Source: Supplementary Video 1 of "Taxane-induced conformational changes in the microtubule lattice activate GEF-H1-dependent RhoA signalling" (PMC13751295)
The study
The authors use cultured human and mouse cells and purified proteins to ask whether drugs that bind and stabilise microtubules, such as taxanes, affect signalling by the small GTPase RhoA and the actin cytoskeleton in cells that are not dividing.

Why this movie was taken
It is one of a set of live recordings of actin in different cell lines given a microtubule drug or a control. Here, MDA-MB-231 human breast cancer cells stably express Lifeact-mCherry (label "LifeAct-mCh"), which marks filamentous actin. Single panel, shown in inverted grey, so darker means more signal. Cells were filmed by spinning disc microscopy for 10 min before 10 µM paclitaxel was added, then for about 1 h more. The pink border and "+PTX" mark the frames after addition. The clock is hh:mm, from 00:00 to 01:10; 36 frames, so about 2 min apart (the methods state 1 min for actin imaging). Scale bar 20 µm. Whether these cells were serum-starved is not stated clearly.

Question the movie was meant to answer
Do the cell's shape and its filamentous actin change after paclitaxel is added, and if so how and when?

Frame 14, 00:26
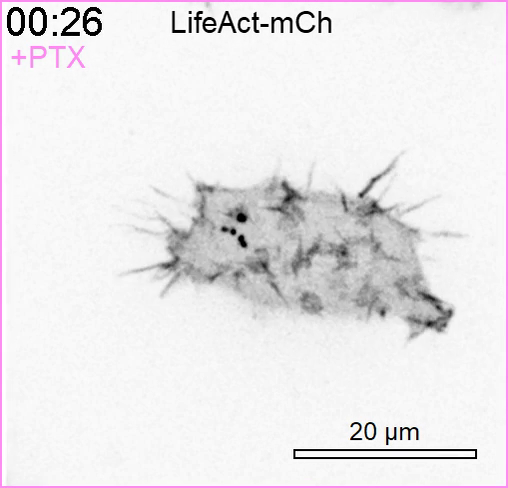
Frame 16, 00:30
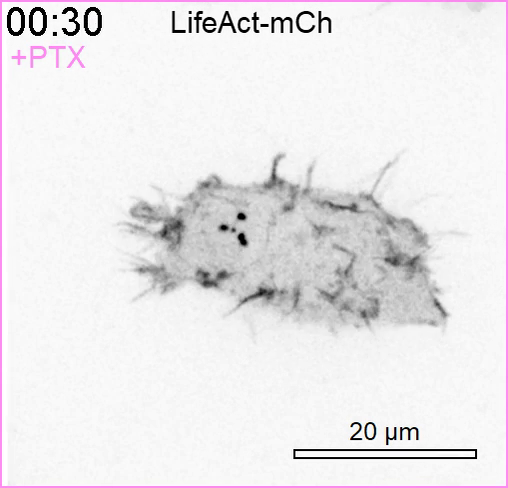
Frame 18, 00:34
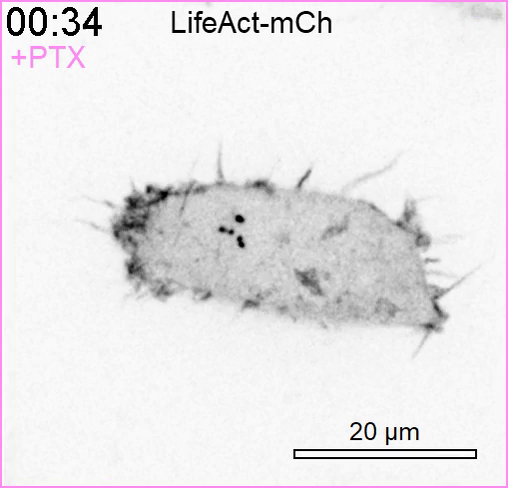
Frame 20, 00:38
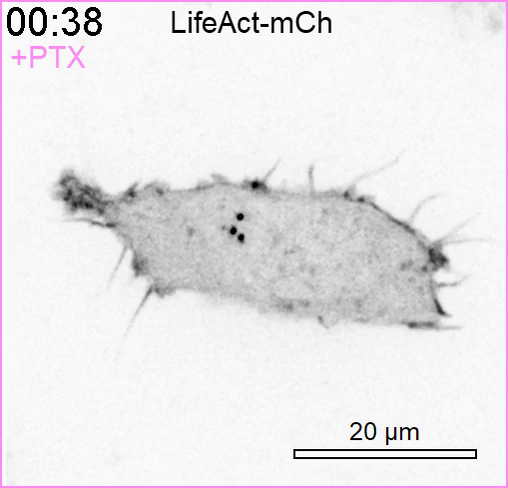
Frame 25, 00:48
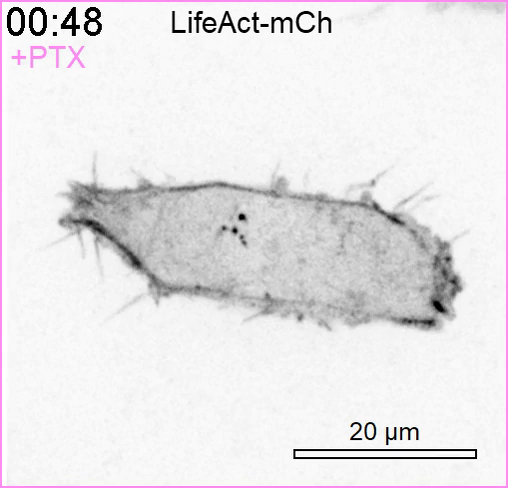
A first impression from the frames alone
Interior actin is most visible when the central puncta look large, suggesting focal height contributes to the apparent actin phases. Seen: the puncta look large through most of 00:20-00:34, when patches and spikes fill the interior. They look smaller around 00:36 and from 00:46 to 01:02, when the interior looks clear. They enlarge again at 01:04-01:10, when interior bundles are prominent again. Inference: either both respond to one actin programme, or the focal plane shifts, so that a lower plane hides dorsal ruffles and favours edge cables. Peripheral cables remain strong at 01:04-01:10, when the puncta look as they did before drug, so the cables survive this objection. The clearing of interior actin during re-spreading is less secure. The correlation is imperfect: the puncta are fairly small at 00:16-00:18, when patches are already appearing.

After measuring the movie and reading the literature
Bright dots do not prove a focus shift
In one breast cancer cell given paclitaxel, the central bright dots tend to look larger when actin fills the cell interior, but the match fails in many frames and the movie gives no good evidence that a drifting focus caused the actin changes, though it cannot exclude a small one.

The test that would settle this, a z-stack, bead or focus log, is not available, so a small change of height cannot be excluded. What can be asked is whether the bright dots are evidence for one.

The first reader described the dots fairly. In this one MDA-MB-231 cell they are large through most of 00:20-00:34, small at 00:36 and 00:46-01:02, and somewhat larger at the end. Interior actin peaks at 00:20-00:30. Yet when frames 14-36 are split at their medians, dot size and interior actin agree in only 13 of 23 frames, by either size measure. At 00:40-00:42 dot area is large over a clear interior, although the saturated cores are then only mid-sized; before drug, at 00:06-00:08, both area and core are large over a fairly clear interior.

Some measurements favour the reader. Saturated-core size correlates with interior actin at 0.57 in frames 14-36, with circular-shift p 0.043, and its frame-to-frame changes correlate at 0.41 over frames 8-36. Late area changes, frames 24-36, correlate at 0.63. Against these, the area correlation is 0.38 with circular-shift p 0.35; frames 19-36 show almost none; holding cell area constant reduces the core value to 0.17; and the normalised mean of the four dots gives 0.10 over frames 8-36. The link is therefore weak and depends on the measure.

A focal shift should move all dots together and affect the whole interior. Dot intensities share no more than shifted series, but dot areas do co-vary in two of three pairings of dot groups, so a shared component is likely and independence is not shown. The clearer point is regional: the late bundles appear in the lower-right quadrant while the upper-left clears. An uneven cell surface could still allow a small shift to do this. Cell thickness is another open possibility, since interior actin falls as the cell re-spreads.

The dots stay within about 0.1 um laterally. Long-lived Lifeact puncta are known, so anchored actin foci are possible, but identity is untested.

No equivalent cluster exists in the five other movies opened, so repetition is untestable. The text reports contraction, re-spreading and stress fibres and not the dots; the Reporting Summary and five review pages add nothing on focus. My conclusion is limited: a partial coincidence in one cell that does not establish a focus artefact.

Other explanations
A. Global focal-height change is the main cause: about 12%. For: coarse epoch match; partial co-variation of puncta; lower edge gradient and higher halo when interior actin is high (rho -0.62, 0.63), also expected from a thicker cell and from later cables. Against: late rise in one quadrant, frames 20-23, shared series no greater than shifted. Perfect focus was fitted, but fitting it does not prove it held.
B. Fixed plane through a cell whose thickness changes, so more dorsal surface is cut when contracted: about 15% as main cause, plausible in part. For: interior actin tracks area. Against: structures are discrete and change place between frames; not decisive. Needs z-stacks.
C. One shared actin programme: about 8%. For: core link, late area changes. Against: three of four puncta do not follow interior actin in 8-36, and the fourth fails the circular-shift test.
D. Exposure/display: frames 6-7 are globally dim (cytosol 18-19 vs 45-65); partial on cytosol leaves core rho 0.44 (14-36), so brightness alone does not explain the link.

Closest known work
Nearest: PMC4103095 (passages opened): tracks LifeAct-GFP puncta in melanoma cells, some followed for 12 frames at 5 min or more, and uses matrix loss to decide which are invadopodia. Same: long-lived Lifeact puncta. Differs: cell line, gelatin, no paclitaxel; no matrix assay here.
PMC10202956 (passages opened): dendritic-cell podosome LifeAct intensity oscillates over 5-8 min, neighbours correlated. Same: puncta varying in intensity. Differs: cell type; no period was tested here.
PMC13751295 (source, passages opened): same movie, silent on puncta and focus.
PMC5943362 (opening only): focus upkeep in time-lapse is a known concern.
Left as new: nothing established; only an anecdote of puncta persisting through paclitaxel contraction in one cell.

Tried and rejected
Gaussian-fit width: cores saturate, so width and amplitude are entangled. Edge gradient, filopodia, halo as focus gauges: confounded by cables and thickness. Blurring frame 14 by up to 4 px lowered interior actin only from 0.186 to 0.146 and edge gradient from 0.159 to 0.088, whereas real clearing reaches about 0.06 with a rising edge gradient; blur does not model another sharp confocal plane, so this is weak. Frames 6-7 as defocus control: exposure and focus cannot be separated. Off-cell fixed spots in Video 6: CV 0.06-0.18 vs 0.34-0.44 for three of four puncta (top 0.10, clipped), but another cell type and microscope; one pair correlates at 0.68 yet not frame to frame, so no focus calibration. Puncta pairs by LoG in the main movie include negative values (-0.30 to 0.29), unlike area measures, so co-variation depends on the measure. Neighbour-cell brightness: that cell moves.

